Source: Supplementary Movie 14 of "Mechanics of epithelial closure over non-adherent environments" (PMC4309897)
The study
The authors grow sheets of epithelial cells on micropatterned surfaces where a fibronectin-coated (adhesive) area surrounds a gap coated with a polymer that cells cannot adhere to (Pluronics). They study how the cells behave at such gaps, using live imaging, traction force microscopy, perturbations and a mechanical model.

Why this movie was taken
It is the live view of the actin cytoskeleton in cells around a gap, made to accompany the force measurements and simulations. The cells are HaCaT human keratinocytes stably expressing GFP-lifeact, which labels filamentous actin (shown in grey; brighter means more signal). No drug or knockdown is mentioned for this movie. It is a single panel; each frame is a z-projection from a spinning disc confocal microscope. The printed clock runs from 00:00 to 20:30 hrs over 42 frames, so about 30 min per frame. Scale bar 20 µm. The gap diameter is not stated for this movie; most gaps in the study are circles of 100 µm.

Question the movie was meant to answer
How are the gap edge and the actin in the cells at and around it arranged over time, and does either change?

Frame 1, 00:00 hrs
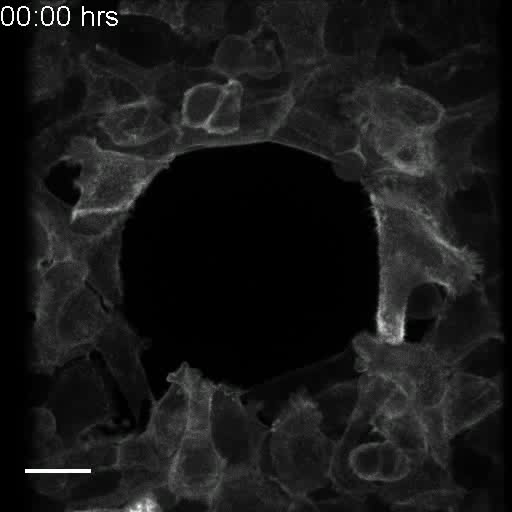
HaCaT keratinocytes form a sheet by gripping fibronectin through integrins and each other through cadherin junctions, both coupled to contractile actomyosin. Epithelia usually close gaps in two ways: edge cells crawl in on lamellipodia, which need something to adhere to, or a multicellular actin cable tightens like a purse string. Pluronics in the gap denies crawling its footholds, so the experiment asks how edge cells arrange their actin there, and whether a cable can pull a suspended sheet inward.

At the start the gap is open, roughly 75–80 µm across, and its border is a mosaic. Along the top, several cells share a smooth, thin F-actin line that continues from cell to cell, as expected of an edge under tension. On the right, one elongated cell lies along the border with strong actin at its margin. At the bottom, by contrast, cells end in ruffled, irregular protrusions that reach only slightly inward, probably exploring without finding a grip. Small spaces between cells behind the edge show that the sheet is not fully sealed. A continuous ring is therefore not evident yet. Lifeact reports F-actin, not myosin or force, and cells probably differ in expression, so brightness between cells is a weak guide to contractility.

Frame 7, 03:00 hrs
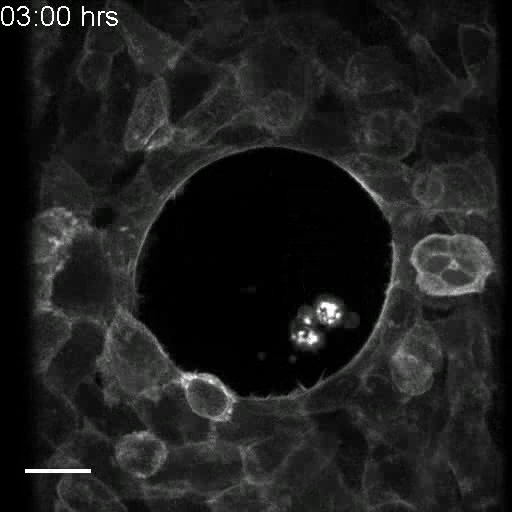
The edge cells have joined their actin into a nearly continuous supracellular cable, but the gap has not shrunk. A thin F-actin line now runs from cell to cell around an almost circular border, still roughly 75–80 µm across. The opening at the lower left widened at first, then cells filled it by about 02:00, probably by crawling on fibronectin. A dim cell that bulged into the gap on the right drew back flush by 02:30, as expected where protrusions find no grip. Tension in the cable probably evens out the curve, while adhesions at the fibronectin border resist inward pull; short spikes remain at the bottom edge.

The ring also absorbs cell turnover. What is probably the elongated right-hand cell rounded up by 02:00, as for mitosis; neighbours held the edge, and by 03:00 it is lobed with internal partitions, possibly an abnormal, multipolar division. The granular bodies in the gap are probably remains of a dying cell, not tissue bridging it.

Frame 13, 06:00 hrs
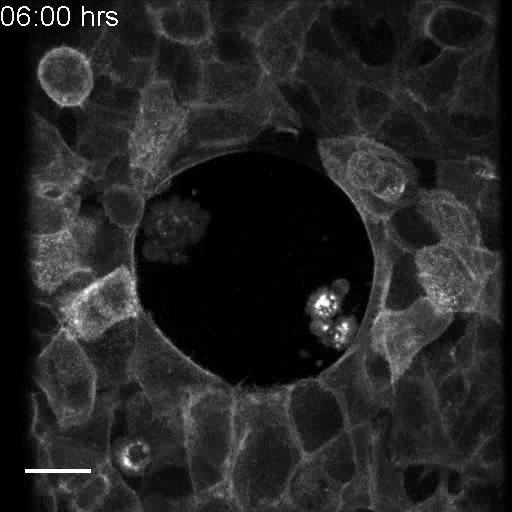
The edge cells keep their shared cable and the gap has narrowed only slightly, from about 77 to 72 µm, with most of that loss by 04:30 and almost none since. Cable tension is probably drawing the suspended margin in a little until adhesion at the fibronectin border and stretching of the cells behind balance it; crowding could also push it inward.

The cells within the ring are not fixed. At the lower left, a strongly labelled cell lies lengthwise along the border at 03:30, then moves along it toward the left side. By 06:00 only its narrow end meets the gap, and a dimmer neighbour carries a smooth F-actin line over the stretch it left. The cable must therefore be rebuilt across changing junctions. Below the gap, cells now point their long axes toward it, as if pulled or packed. At the upper right the line is faint beside a dark area, either a cell expressing little lifeact or a real opening. The granular mass at the upper left, clear from 04:30, is probably debris.

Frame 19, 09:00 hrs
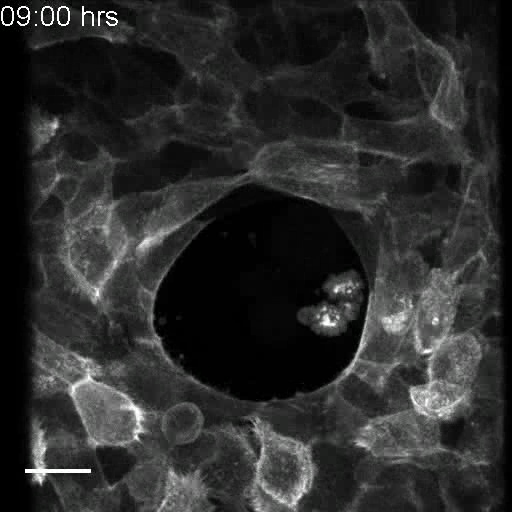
The gap has resumed narrowing, from about 72 to 64 µm, mostly after 07:00, so the earlier pause was not a final balance. Closure is lopsided: the top margin advances most, the left less, while the bottom backs off slightly. At the top, cells stretch along the border into an arch with strong F-actin from 07:30, but the actual edge lies inside it, bounded by a faint line. A thin or weakly labelled cell layer probably spans that space, suspended over the Pluronics, making a low-lifeact cell likelier than an opening for the earlier dark area there.

The cable is also broken and repaired. A strongly labelled cell lies along the lower border at 08:00, with spikes on its outer side; by 08:30 the edge there is notched and a similar cell sits further back. By 09:00 dim neighbours have restored a smooth margin. Cells on both flanks shift toward the bottom, so collective sheet movement may help cable tension push the top inward.

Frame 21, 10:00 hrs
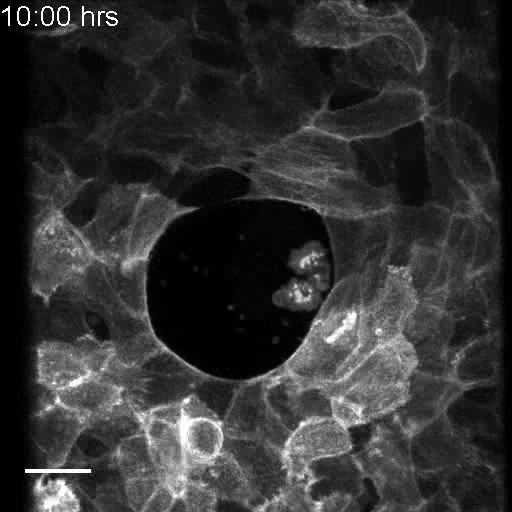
The edge cells close the gap faster now, from about 64 to 56 µm in an hour. The right margin seems to advance most, but cells on every side and the debris shift about 9 µm leftward together; relative to those cells the left margin gains most, about 8 µm, the bottom less, and the right only 1–2 µm. At the lower right, strongly labelled cells flatten along the border, and one that lay just behind the margin at 09:00 forms part of it by 10:00. Cells behind can thus join the edge, so migration or crowding may add to cable tension. The bottom margin loses its spikes and becomes a smooth F-actin line by 09:30, consistent with tension.

The upper arch parts: its left cell draws back, and a dark area between the two cells grows from 09:30. This could be a weakly labelled cell or a hole behind a thin strand.

At the lower left, a cell rounds up at 09:30, with fibres reaching outward, and two adjoining cells lie there by 10:00, probably daughters. Division may add cells, but is probably not essential: the study's thymidine-treated HaCaT sheet also closes its gap.

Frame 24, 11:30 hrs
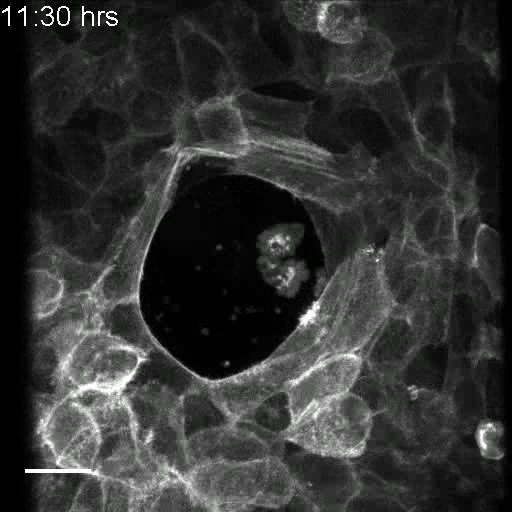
The upper margin gives way and the gap reopens, growing from about 55 to 64 µm from top to bottom by 11:00 while its width stays near 56 µm. At 10:30 the thin F-actin strand below the dark area at the arch is already lost, but a uniform, very faint signal still fills that area and ends sharply about where the strand ran. By 11:00 this veil remains only in the upper-left corner. The gap itself is darker still, so a very thin or weakly labelled layer probably lost its F-actin edge and then drew back, rather than a hole simply joining the gap; stray signal cannot be excluded. Its support over Pluronics probably came only from neighbouring cells.

The edge cells then rebuild the border. From 10:30 the left-hand cell lengthens along it with parallel F-actin bundles, and by 11:30 it meets the upper cells' bundles at a corner. A faint layer spans that corner, with the actual edge inside it. Lower-right cells also align with the border. Straighter segments meet at a point at the bottom, as expected of tension between anchored junctions.

Behind the lower-left edge, strongly labelled cells shift and spread while dim edge cells keep their line unbroken.

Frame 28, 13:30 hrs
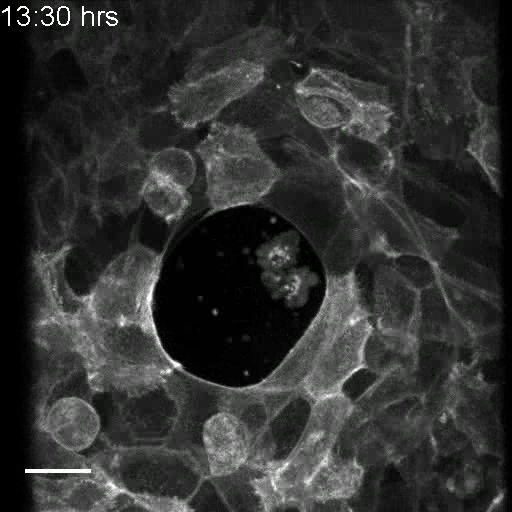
The edge cells repair the reopened border and the gap narrows again, from about 57 × 63 µm to 53 × 55 µm, nearly all by 13:00. It also becomes rounder: the upper-left corner is smoothed out by 12:30, as expected when a re-linked cable evens out tension. The top margin seems to advance most, but the sheet and the debris shift about 6 µm toward the bottom together; relative to the cells, top and bottom each gain about 3 µm, so the repair draws in opposite sides about equally.

The repair does not depend on keeping the thick bundles. The upper cells lose their arch of parallel F-actin, shorten and turn, so by 13:30 one touches the gap only by its narrow base. A weakly labelled cell carries the thin, smooth line at the upper right. On the left, F-actin thickens along the margin by 13:30, with a dense spot at the lower-left corner, probably a loaded junction.

Strongly labelled cells above the gap travel toward it, and left-hand cells spread downward with fringed fronts, so crawling on fibronectin probably supplies the edge. Just behind the upper-left margin, a cell is round at 13:00 and paired by 13:30, a probable division the border tolerates.

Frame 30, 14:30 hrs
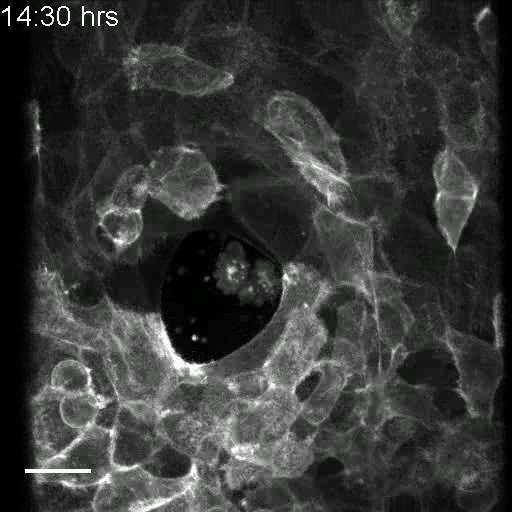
The edge cells now close the gap at the fastest sustained rate so far. It shrinks from about 53 × 55 µm to 37 × 40 µm, roughly halving its area in an hour, and stays smooth. A cable under steady tension pulls inward harder as its curve tightens, which may explain the acceleration, but cells also pack more densely below the gap, so pushing or crawling from behind probably helps.

F-actin is distributed very unevenly along this edge. The lower-left cells slide along the border and concentrate it into a thick band by 14:30, while weakly labelled cells carry only a faint line at the upper left. The upper cell loses its foothold on the gap as that dim layer spreads beneath it. Both kinds of margin hold, so bright actin is not a simple measure of local pull.

At the lower left, a round cell becomes two by 14:00, probably by division, while the border stays intact.

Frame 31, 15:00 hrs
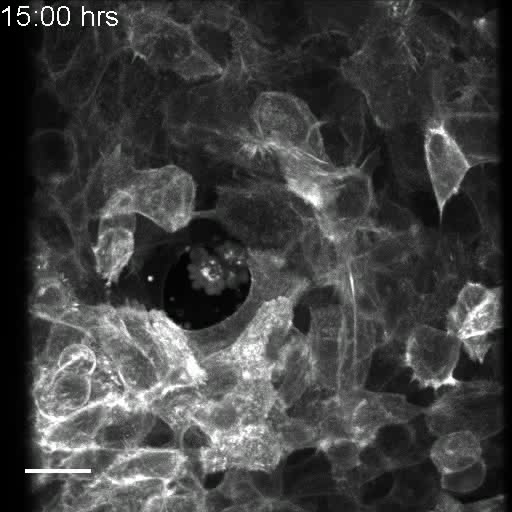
The edge cells halve the gap's area again, now in only 30 minutes: it shrinks from about 37 × 40 µm to 27 × 27 µm and becomes almost circular. The bottom and right margins now make most of the gain, each advancing about 10 µm, while the left barely moves. Debris and several cells shift leftward too, so part of the right margin's advance may be sheet movement or drift.

The lower-left cell's thick F-actin band has largely left the border. Its dense end now sits well behind the margin, while the weakly labelled cell at the bottom has widened from a thin crescent and carries a faint, smooth line in its place. The fastest closure so far thus does not need a thick bundle along the whole edge. A thin cable on a tighter curve probably suffices, helped by strongly labelled cells crowding up from below.

Behind the upper-left margin, the formerly round cell lengthens and puts out spikes, probably respreading after division.

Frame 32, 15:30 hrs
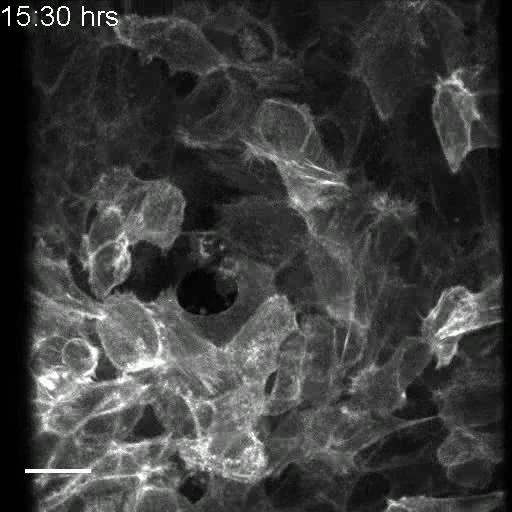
The edge cells are nearing closure: the gap shrinks from about 27 µm across to 18 × 14 µm, losing roughly two-thirds of its area in 30 minutes. The upper margin contributes most, advancing about 8–9 µm against about 4 µm elsewhere. Its faint layer now lies where open gap was, and much of the granular debris sits over it, so cells probably slid under or past the remains rather than being blocked by them.

The border stays smooth but carries no bright ring. The lower-left cell's thick F-actin band has dispersed into finer fibres as the cell lies broader beside the gap, while the dim cell below and to the right wraps the border as a wedge between strongly labelled neighbours. This strengthens the view that final closure needs no thick bundle. A thin, contractile line could suffice on so tight a curve, perhaps helped by crowding, though lifeact cannot separate the two. The dark patches left of the gap are brighter than the gap itself, so weakly labelled cells probably cover them.

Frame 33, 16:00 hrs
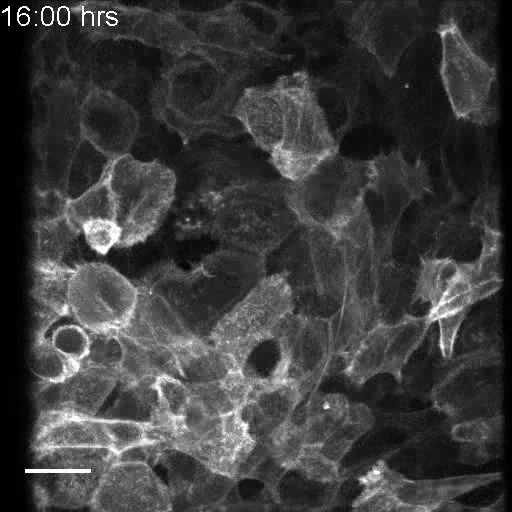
The edge cells have all but closed the gap: the 18 × 14 µm opening is reduced to, at most, a dark remnant about 3 µm wide. That remnant lies where the old opening should be, since debris and neighbouring cells shift together, partly through sheet movement or drift. The dim wedge-shaped cell to the lower right now covers most of the former gap. Its tip carries a short, curled F-actin line, probably the last contracted piece of margin or a ruffle; no thick ring forms. The dark strip beside it could be thin, weakly labelled cells or a slit still open, so I can't call the seal complete.

Behind the edge, the cell I thought was respreading at the upper left shrinks instead into a compact, F-actin-rich body about 10 µm across. That weakens my respreading reading and suggests contraction, perhaps toward extrusion or death. Below, a narrow dark slit between cells widens to about 10 µm, either a fresh opening under tension or an unlabelled cell.

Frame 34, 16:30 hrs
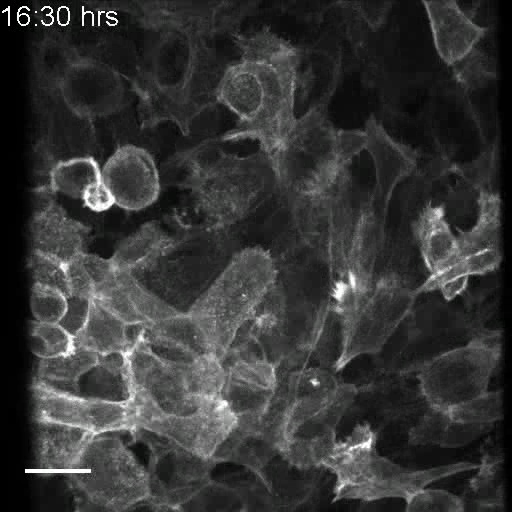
The edge cells now appear to have closed the gap: after allowing for the sheet's shift of several micrometres, the 3 µm remnant and the curled F-actin line are gone. The dim wedge-shaped cell fills most of the site, and a brighter neighbour to its left meets it with a short, fringed F-actin front. The cable has thus probably been dismantled or absorbed into ordinary junctions. A dark strip beneath the debris keeps complete sealing uncertain.

The sheet stays dynamic. The 10 µm dark spot below is now covered by cells with fine fibres, while a new slit of roughly 10 × 5 µm appears above the debris, edged by F-actin, possibly a tear under tension.

At the upper left, two spread cells round up around the compact body, which now looks blistered. They may be entering mitosis or losing adhesion. The large bisected round cell at the lower left is replaced by flatter cells, probably respreading daughters.

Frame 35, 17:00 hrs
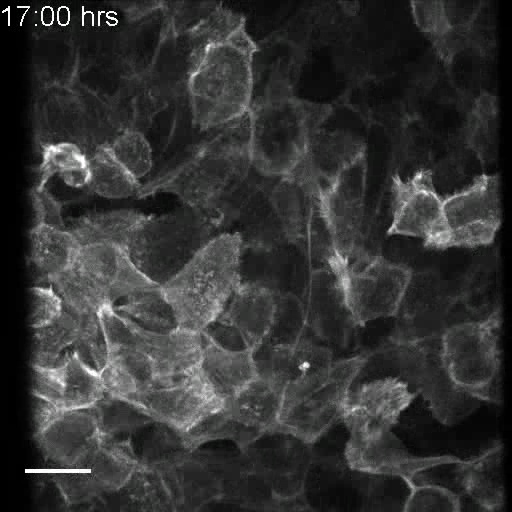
The edge cells still hold the original gap closed, but the sheet beside it has parted. A sharply bounded slit, about 35 × 6 µm, now separates the upper-left cells from the dim cell covering the site. It probably sharpened out of the looser dark area there before, so my earlier reading that weakly labelled cells covered the patches left of the gap now looks doubtful; part was probably open. No continuous F-actin cable lines the slit, although a fibre bundle runs to its upper border. Cells rounding and shifting apart could have opened it. The small slit above the debris is gone, so such openings can seal quickly.

At the upper left, the large round cell becomes two cells sharing a straight F-actin boundary, supporting mitosis. Its neighbour collapses into a bright, crumpled mass, more consistent with contraction or death.

Below, F-actin fibres converge on a bright junction across a dim cell, suggesting tension there.

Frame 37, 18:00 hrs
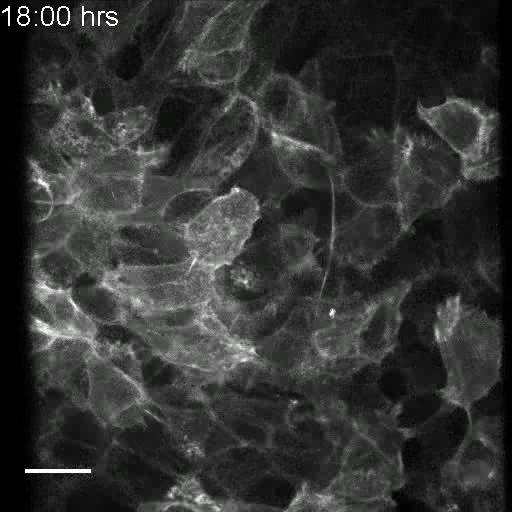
The sheet repairs the slit beside the old gap in two steps and keeps the site closed. By 17:30 roughly the right-hand two-thirds of the 35 × 6 µm slit is covered, but a dark remnant about 15 µm long persists at its left end and is gone by 18:00. No actin ring precedes this, so spreading from the slit's sides probably sealed it. Beside the repair, a strongly labelled left-hand cell meets the dim cell at a bright, straight F-actin border at 17:30, probably a tensed junction. By 18:00 that border has faded and the dim patch has narrowed to about 15 × 9 µm, as if neighbours were crowding or overlapping it, though a small opening cannot be excluded. Cells and debris shift together by nearly 20 µm, from sheet movement, drift or both.

Below, the fibres that converged on a bright junction disperse, suggesting tension there was temporary, while the strong cells realign their F-actin sideways.

At the upper left, the paired cells and crumpled mass give way to ragged, granular patches. This fits ruffled respreading or continuing death, so I am less sure the paired cells were healthy daughters.

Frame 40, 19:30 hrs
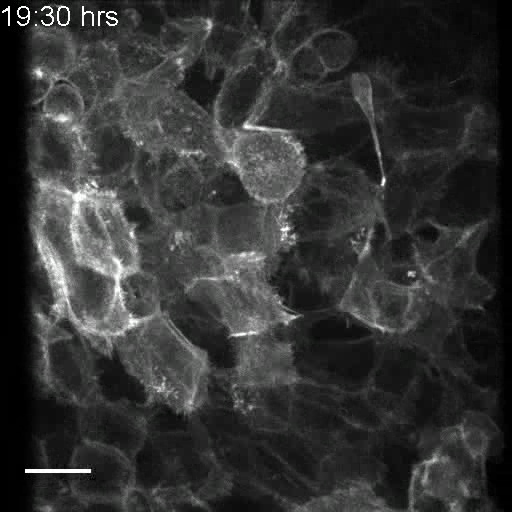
The sheet keeps the original gap closed and goes on remodelling. The site, followed by the debris and neighbouring cells that shift together by about 25 µm, shows no reopened circular gap. A bright F-actin rim about 15 µm across does appear beside it at 19:00 and is gone by 19:30, but its interior is as bright as weakly labelled cells and a round dim cell lies there afterwards. It is therefore probably one rounded cell's cortex or junctions, not a cable around a new opening.

The strongly labelled cells below the site shorten and gain short, straight, bright ends, probably loaded junctions. The speckled cell above becomes nearly round, perhaps approaching mitosis or loosening its grip. At the left, strongly labelled cells carried further into view show thick cortical F-actin meeting at bright vertices. This resembles a shared cable, yet it surrounds cells rather than the gap.

Elsewhere, a dark space beside the lower cells widens to roughly 10 × 20 µm by 19:30, either a small opening or a weakly labelled cell. The long strand becomes a club with a tail, probably a retracting process. At the upper left, broad, speckled cells now cover the ragged patches' area, favouring respreading of at least some cells over death.

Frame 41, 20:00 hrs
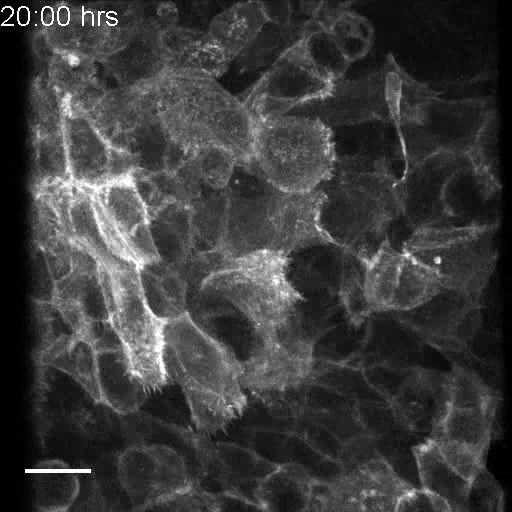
The sheet keeps the original gap closed while its cells migrate. Allowing for a shared shift of about 8 µm, dim cells still cover the site without an F-actin ring or a circular opening.

The main change is at the left. The lower strongly labelled cell, whose thick rounded border resembled a cable at 19:30, elongates away from its neighbours into a narrow column. Its tip advances roughly 20 µm relative to the sheet and ends in short F-actin spikes. The cell to its right also presents a fringed front, so both are probably crawling on fibronectin. The trailing cells keep thick cortical actin, and a straight border above them sharpens, perhaps pulled taut.

Below the site, the strong cells lose their straight, bright ends and form a ruffled, curved mass, so any loading there was brief. The dark space beside them shortens to about 13 × 14 µm as cells approach beneath it. The rounded speckled cell now has a spiky margin without shrinking, which weakens my mitosis suggestion.

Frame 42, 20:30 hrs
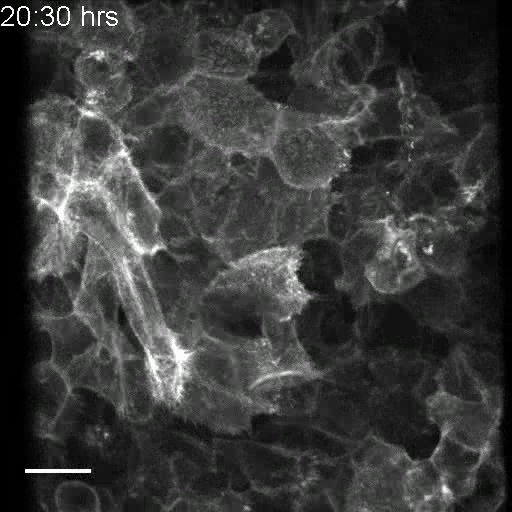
The sheet ends the movie with the original gap still closed: dim cells cover the site, with thin F-actin lines between them and no ring. The cable was thus temporary, while actin elsewhere keeps reorganising.

At the left, the column-shaped cell nearly stops advancing: allowing for a shared shift of roughly 4–8 µm, its tip gains only a few micrometres. Its F-actin gathers into lengthwise bundles, and the bright junction on its flank moves toward the tip and grows spikes, so the cell is probably pulling against anchored neighbours. A narrow dark slit beside it may reflect that strain. The neighbouring cell flattens and dims, probably by spreading, and the straight border above is lost, so any tension there was brief.

Below the site, a curved F-actin line about 20 µm long appears, either a cell border or a contractile arc. On the right, one cell crumples inward, possibly dying. The club and tail break into beads, so fragmentation now fits better than the simple retraction I proposed.

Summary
HaCaT cells grip fibronectin and one another, so their contractile actin can hold a sheet taut across a gap that offers no footholds. At 00:00 hrs the gap is 75–80 µm wide, with smooth F-actin lines in some places and ruffled protrusions in others. By 03:00 the edge cells share a nearly continuous cable around a rounder border. Closure is slow at first, reaching about 72 µm by 06:00 and 56 µm by 10:00. The upper margin loses its F-actin strand by 10:30 and the gap reopens by 11:00, to 64 µm from top to bottom; edge cells then rebuild it by 13:30 (53 × 55 µm). Closure accelerates to 27 µm at 15:00, and the gap appears closed by 16:30. Cable tension probably drives closure, helped by crawling or crowding from cells behind. In the study's companion movies, blebbistatin reopens a partly closed gap and the edge recoils after laser ablation, which supports contractile tension; a thymidine-treated sheet still closes, so the divisions probably seen here need not drive it. A slit beside the site at 17:00 is mostly covered by 17:30 and closed by 18:00. The old gap stays closed to 20:30 while the cells around it keep migrating and reorganising their actin.

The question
The movie answers this clearly for the arrangement of edge and actin, but only partly for mechanism. Both change. The edge goes from a mosaic (00:00) to a smooth border with a multicellular F-actin line (03:00, 10:00), is disrupted and repaired (10:30–13:30), and shrinks nearly to a circle (15:00). Actin along it stays uneven: thick bundles come and go, while dim cells carry only thin lines. Behind the edge, fibres realign and cells change places. After closure no cable remains around the site (16:30–20:30); a brief rim beside it at 19:00 probably outlines one rounded cell. Lifeact shows neither force nor myosin, and expression varies between cells. Shared shifts of the sheet obscure which margin advances at some stages (clearest at 09:00–10:00 and 11:30–13:30), and dark, weakly labelled cells blur the exact closure time and completeness of sealing.

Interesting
1. Closure speeds up late, from a few micrometres per hour to about 20 (14:30–15:30). Tighter curvature may make the same cable tension more effective, or crowding may push harder. I am confident of the acceleration, not its cause. The study's ablation movie shows that the edge is under tension; comparing recoil at the cable and in cells behind, at different gap sizes, could separate these.

2. Weakly labelled cells hold and advance smooth margins, and fast closure continues as a thick bundle leaves the border (15:00–15:30). Thin cables may therefore suffice. Confidence is moderate, because expression differs. Phalloidin and phospho-myosin staining, with recoil after ablation, would test it.

3. The upper margin gives way between 10:00 and 11:00, yet the border is rebuilt and closes. The F-actin strand goes first, leaving a very faint veil with a sharp edge at 10:30 that has mostly withdrawn by 11:00. A suspended layer that loses its cable may thus retract, then re-link through junctions. I am fairly sure of the reopening, less sure that the veil is a thin layer rather than stray signal. Membrane and E-cadherin labels with faster imaging, then targeted cuts, would test this.

